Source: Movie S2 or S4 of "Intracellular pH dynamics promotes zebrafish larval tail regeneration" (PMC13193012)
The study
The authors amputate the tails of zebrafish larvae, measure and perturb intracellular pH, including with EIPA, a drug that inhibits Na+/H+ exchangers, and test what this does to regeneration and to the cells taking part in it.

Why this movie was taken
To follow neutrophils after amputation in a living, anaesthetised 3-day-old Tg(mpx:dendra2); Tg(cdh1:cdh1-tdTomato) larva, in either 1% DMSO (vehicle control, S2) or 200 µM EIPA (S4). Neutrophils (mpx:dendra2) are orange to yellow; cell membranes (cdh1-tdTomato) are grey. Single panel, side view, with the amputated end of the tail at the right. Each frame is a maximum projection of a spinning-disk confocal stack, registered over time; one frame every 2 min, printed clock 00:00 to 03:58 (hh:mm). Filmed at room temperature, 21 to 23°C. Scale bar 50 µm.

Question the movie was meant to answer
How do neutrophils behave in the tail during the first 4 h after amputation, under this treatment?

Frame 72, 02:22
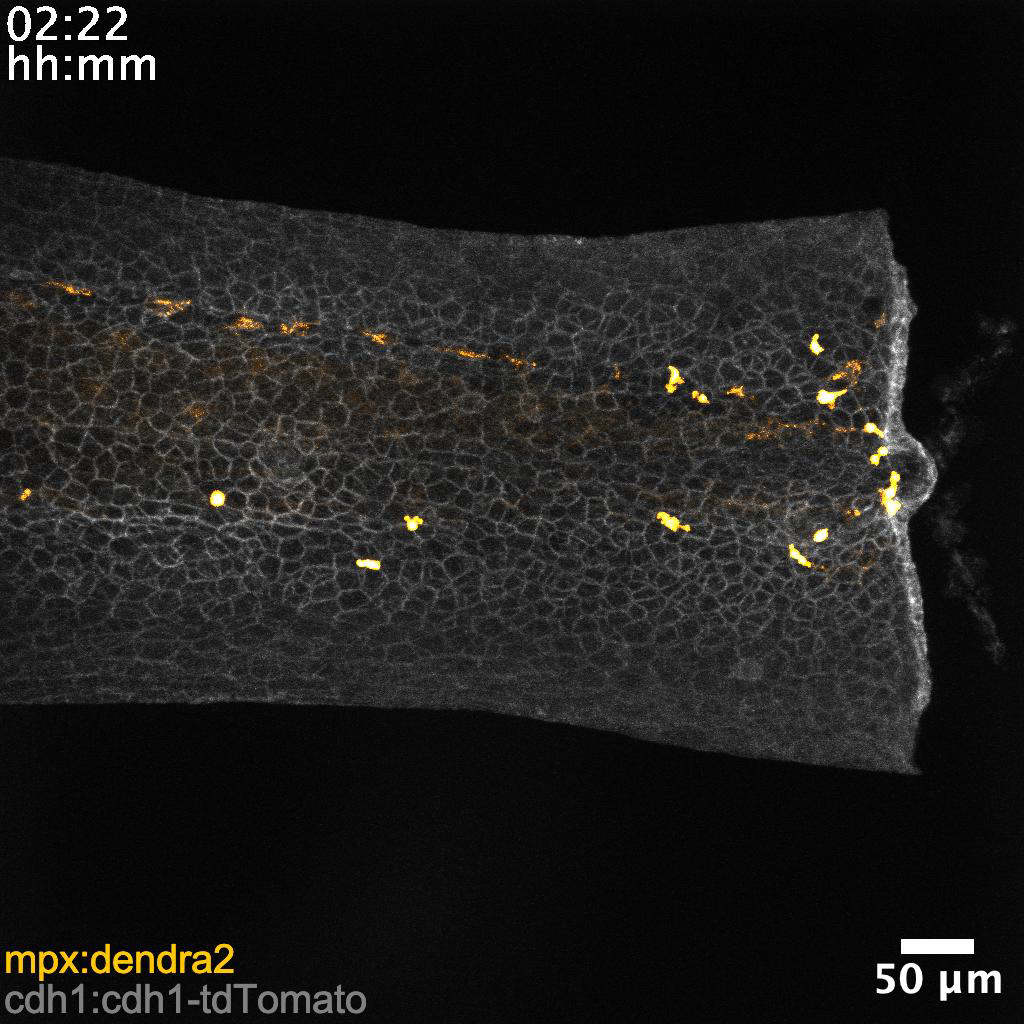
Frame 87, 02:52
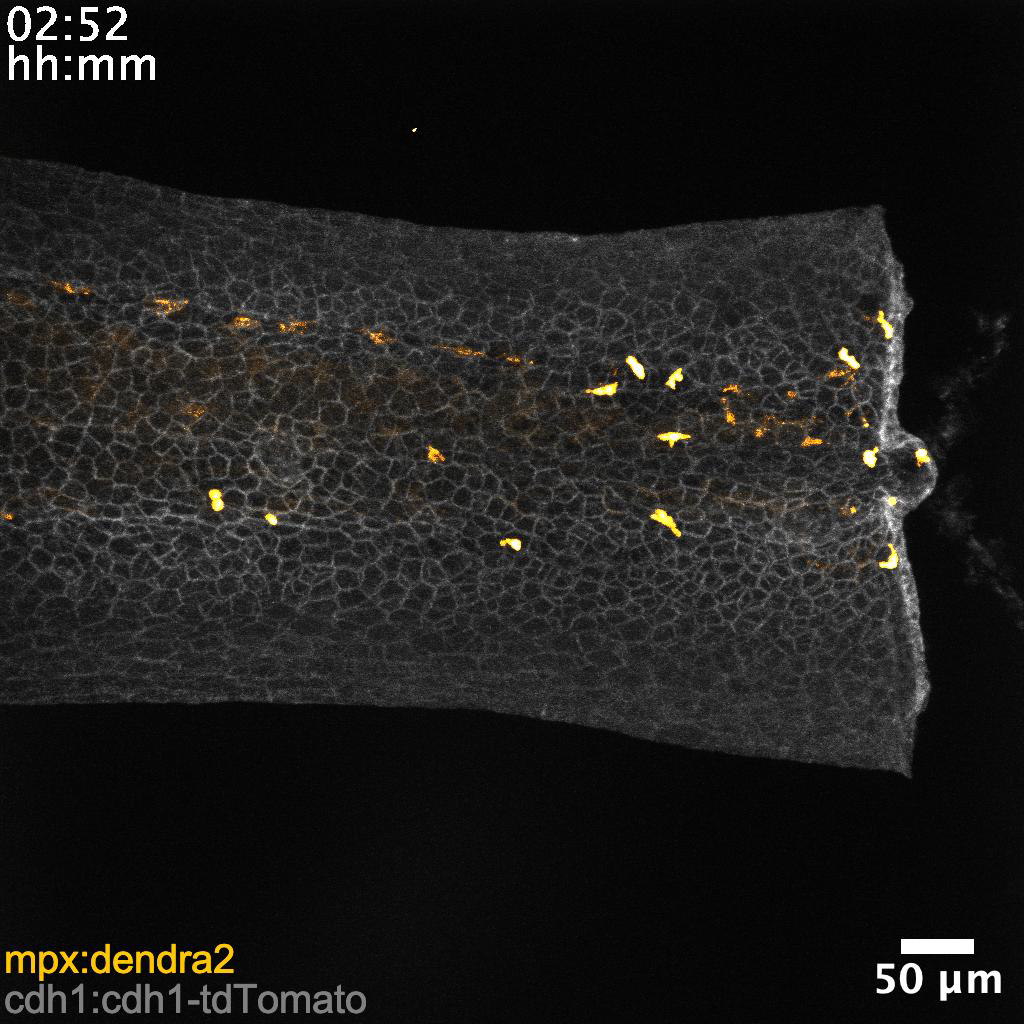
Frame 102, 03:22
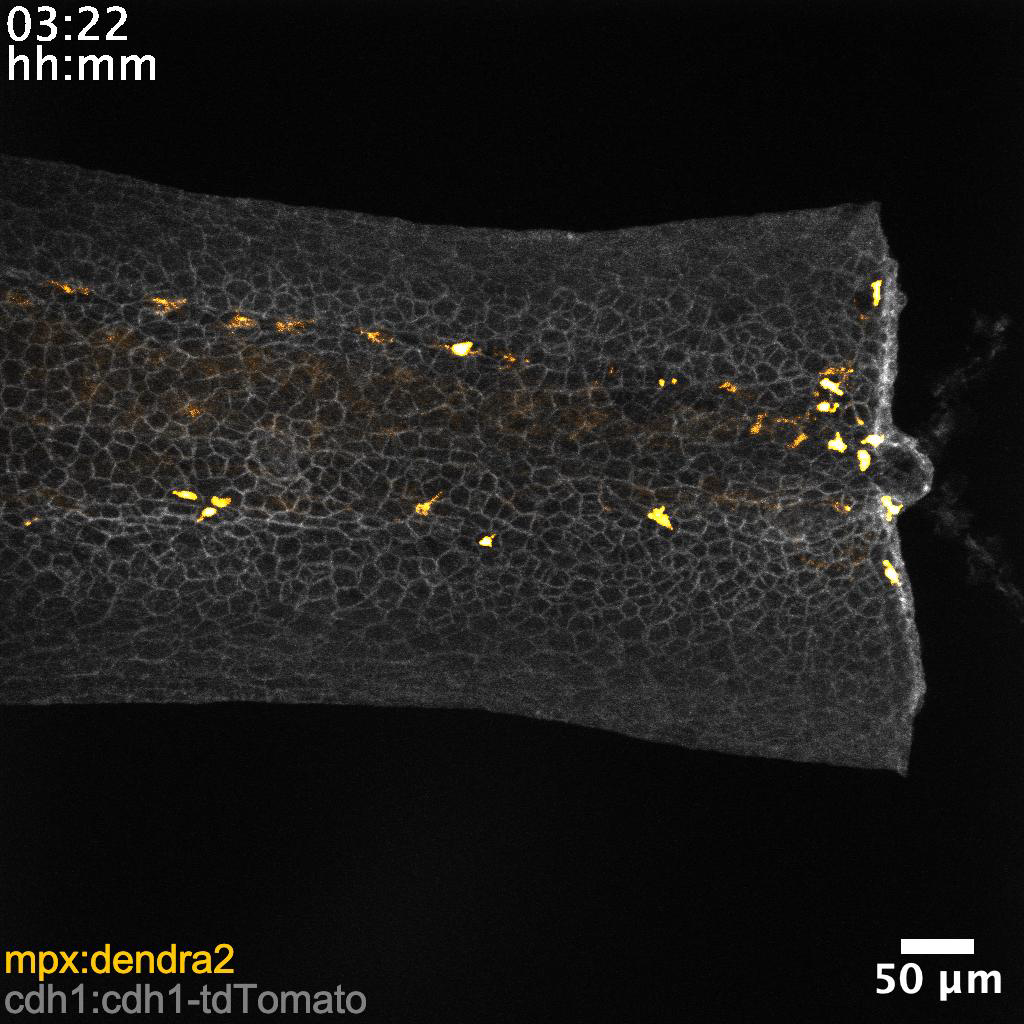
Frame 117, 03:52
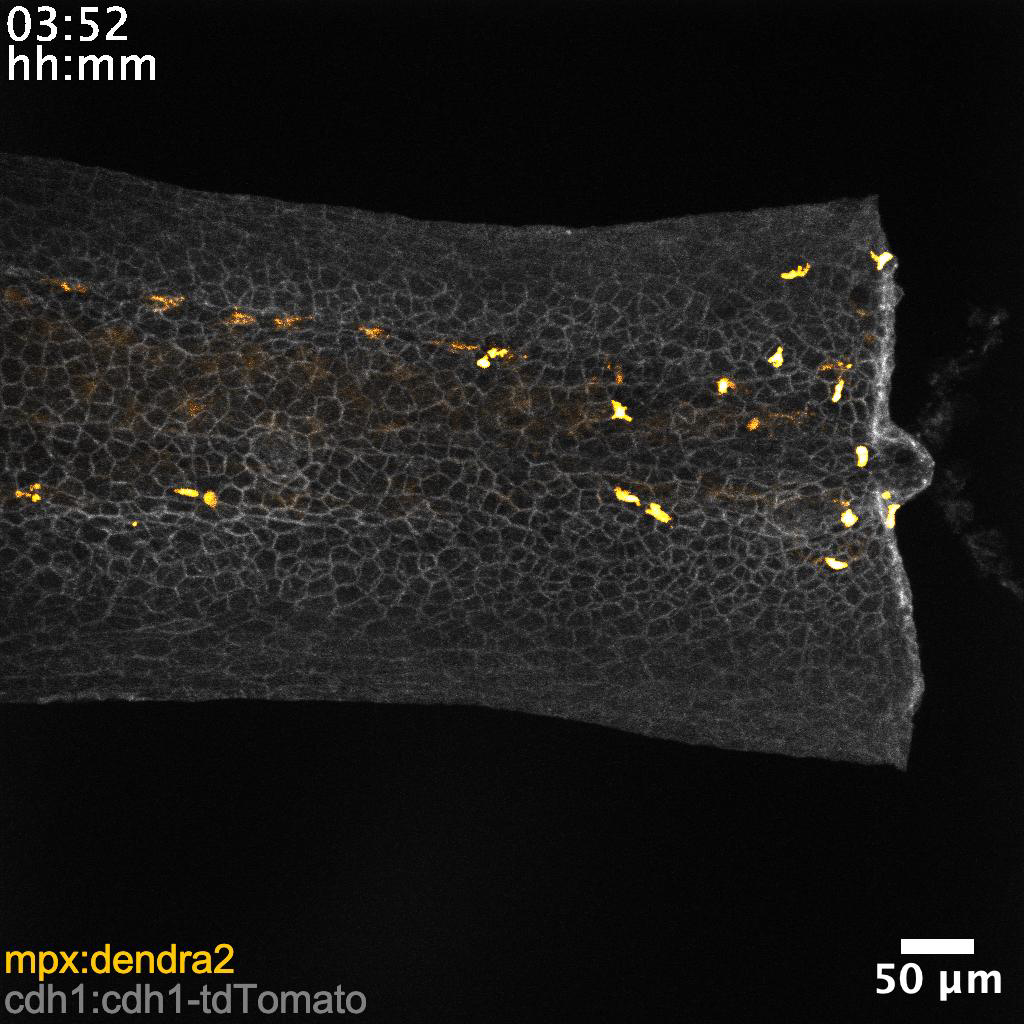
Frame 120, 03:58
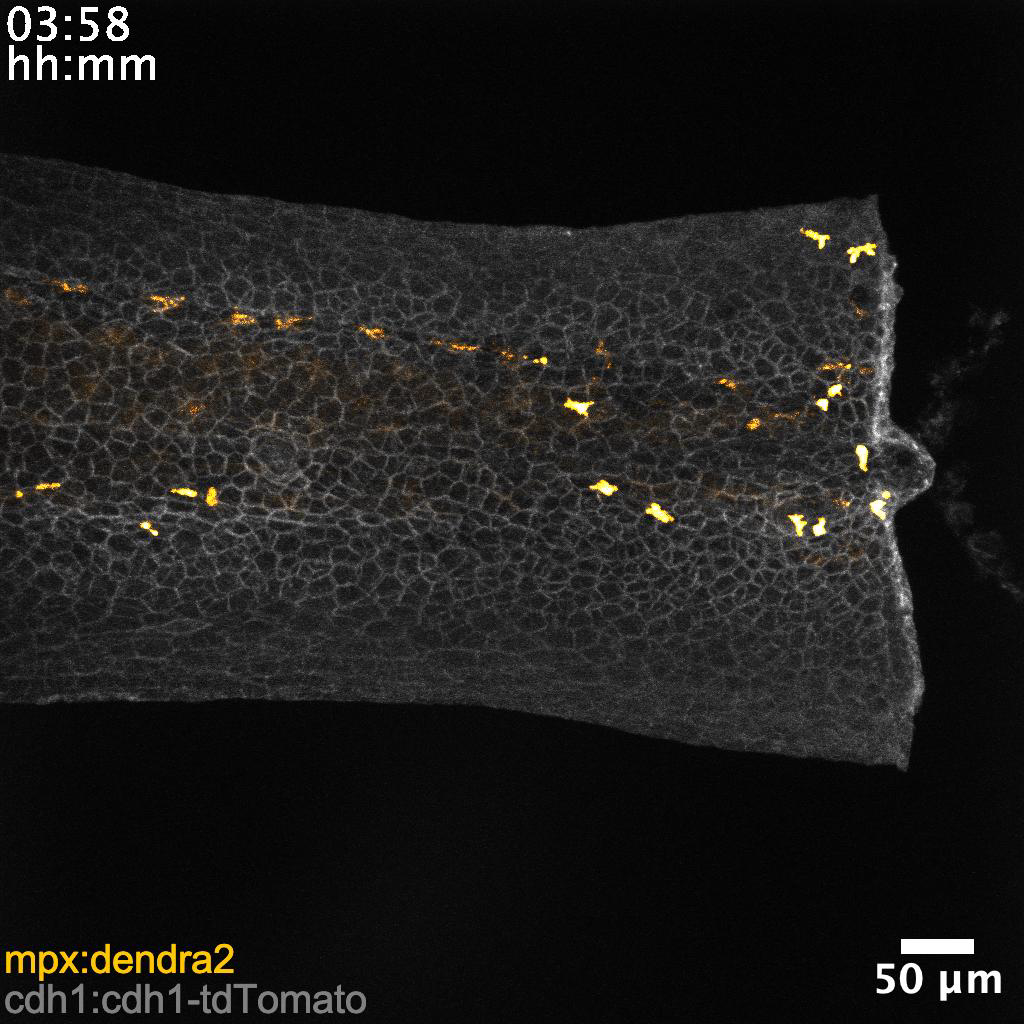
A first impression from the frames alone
A long-range retreating neutrophil follows the dorsal dashed track, pauses, then appears to come back along it. Seen: the dorsal cell that leaves the inland group after 03:02 moves away along the row of dashes, slows over 03:22-03:36 and waits near 03:36-03:44. A body on the same line then lies nearer the wound at 03:50, 03:52 and, dimmer, 03:58, a return of roughly 70-80 µm. The notes report the retreat but not this reversal. Inference: even a retreat of this length may be exploration and not committed reverse migration, and the dashed line (pigment cells or a longitudinal vessel, not identified) may be a guide rail. Identity is fairly secure because the track is isolated, but the last positions are dim.

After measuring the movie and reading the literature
Neutrophil moves inland, then turns back
In one living zebrafish larva with its tail tip cut off, one neutrophil crawled about 145 µm further inland, partly along a line of static bright dashes, sat still for about 15 minutes, then travelled at least 80 µm back towards the wound, which fits the two-way wandering of neutrophils already described around wounds.

After tail amputation, neutrophils crawl to the cut, and some later move away. The question is whether one retreating neutrophil really turned round, and whether a dashed dorsal line guided it.

What was not tested comes first: the cause of the turn, the nature of the dashes, and the cell's fate after the movie. Whether it had ever been at the wound was tested and came out unclear, because it merges with another cell at 02:34-02:36; one of the two came from the wound edge, the other had wandered dorsally.

The reversal itself is real, for one cell in one larva. It moved 136 µm net inland from 02:54 to 03:28 at 4.2 µm/min, hardly moved (8 µm) until 03:42, then came back 83 µm from 03:44 to 03:58 at 6.1 µm/min, still travelling at the end. It fades at frames 98, 115-116 and 120. Frame 115 is the weakest link, since the dashes alone once gave a blob as large; but the cell is bright again at frames 116-118, one normal step further on, and no second cell-sized body is near. Its return path was nearly empty of bright signal earlier, and drift is far too small.

So a retreat of this length need not be a commitment to leave. The guide-rail idea is only suggestive. The cell stays within about 6 µm of the line while moving along it, but rests 8-10 µm away and crosses it. The dashes are static and present before the cut.

Turning back is not special to this line. A dorsal-fin cell in the same larva went roughly 160 µm inland in 20 min, then travelled to near the wound. Automatic tracking found excursions of at least 40 µm both ways in 4 of 50 tracks, three of them inland and back, including this one; another is plausible but crowded, and one was not checked by eye. The EIPA movie gave 0 of 41, which one larva and a breaking tracker cannot turn into a drug effect.

Fig. 6A shows this larva in the DMSO row. The paper plots net end positions (Fig. S10), which conceal reversals, and I found no report of this event. The behaviour is expected: dispersal from tail wounds is better described without drift (PMC3413999), and Cxcr2 supports bidirectional motion at wounds (PMC6856356). The straight legs are more persistent than a simple random walk, so guidance or renewed attraction is not excluded. I commit to ordinary exploratory migration, about 80%, with low interest.

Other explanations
(1) Cell swap or dash mistaken for the return: about 4%. Against: near-continuous track, no second cell-sized body in the box, empty earlier boxes. For: faint frames 98 and 115, and dash flicker of 22 px at frame 111.
(2) Dashed line as guide (vessel outer surface, lymphatic, myotome border) as a contributing factor: about 30%. For: within about 6 µm while moving along it (1 of 1 cell). Against: pause 8-10 µm off it, crossing, the other inland-and-back cell I checked early was off it, no vessel marker, projection hides depth. No chance-level test of closeness was made.
(3) Committed exit or return to circulation: about 5% in the filmed window, contradicted by the turn; it could still leave later.
(4) Renewed attraction to the wound (directed re-recruitment): about 15%; return is straight and faster than the retreat, but there is no gradient readout.
(5) Drift: under 1%; about 5 px against 120 px.
(6) Drug effect: unlikely; Fig. 6A puts this larva in the DMSO row.
Rivals 2 and 4 can overlap with the main reading.

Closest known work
Nearest opened: PMC6856356 (passages): Cxcr2 promotes bidirectional, exploratory motion and net reverse traffic at ventral fin wounds. Same: neutrophils moving both ways at a wound. Different: up to 2 h, fin wound, population measures. Left as new: only this individual out-pause-back track near the dorsal dashes, one cell.
PMC3413999 (passages): photoconverted neutrophils leave a tail transection in a way better described by zero-drift diffusion. Same: retreat need not be directed. Different: population model.
PMC7604347 (passages): cells crawl on outer vessel surfaces; after tail transection neutrophils increase use of parachordal lymphatic and dorsal aorta, macrophages of parachordal lymphatic and dorsal vessel. Same: longitudinal routes. Different: dashes here are unidentified; increased dorsal vessel use was reported for macrophages, which does not favour a neutrophil rail there.
PMC9686117 (passages): review of reverse migration. PMC4661044: seen in search listing only. PMC5505566 (bidirectional leukocyte migration, cited): could not be opened.

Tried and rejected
Cell swap or dash artefact, by earlier-median boxes and listing of other objects: unlikely, but the dashes can flicker to 22 px (frame 111), so frame 115 is weak. Drift and repeated frames: rejected. Trace to the wound edge: ambiguous at the merge in frames 78-79. Automatic reversal count: 4/50 against 0/41, not a treatment comparison (one larva each, broken tracks). The automatic target track started on another cell at frames 87-88, so its 141/65 µm legs were not used; the hand-checked track was. Cause of dimming not resolved: on return the cell is bright at x about 508 (frame 118), near where it dimmed on the way out.

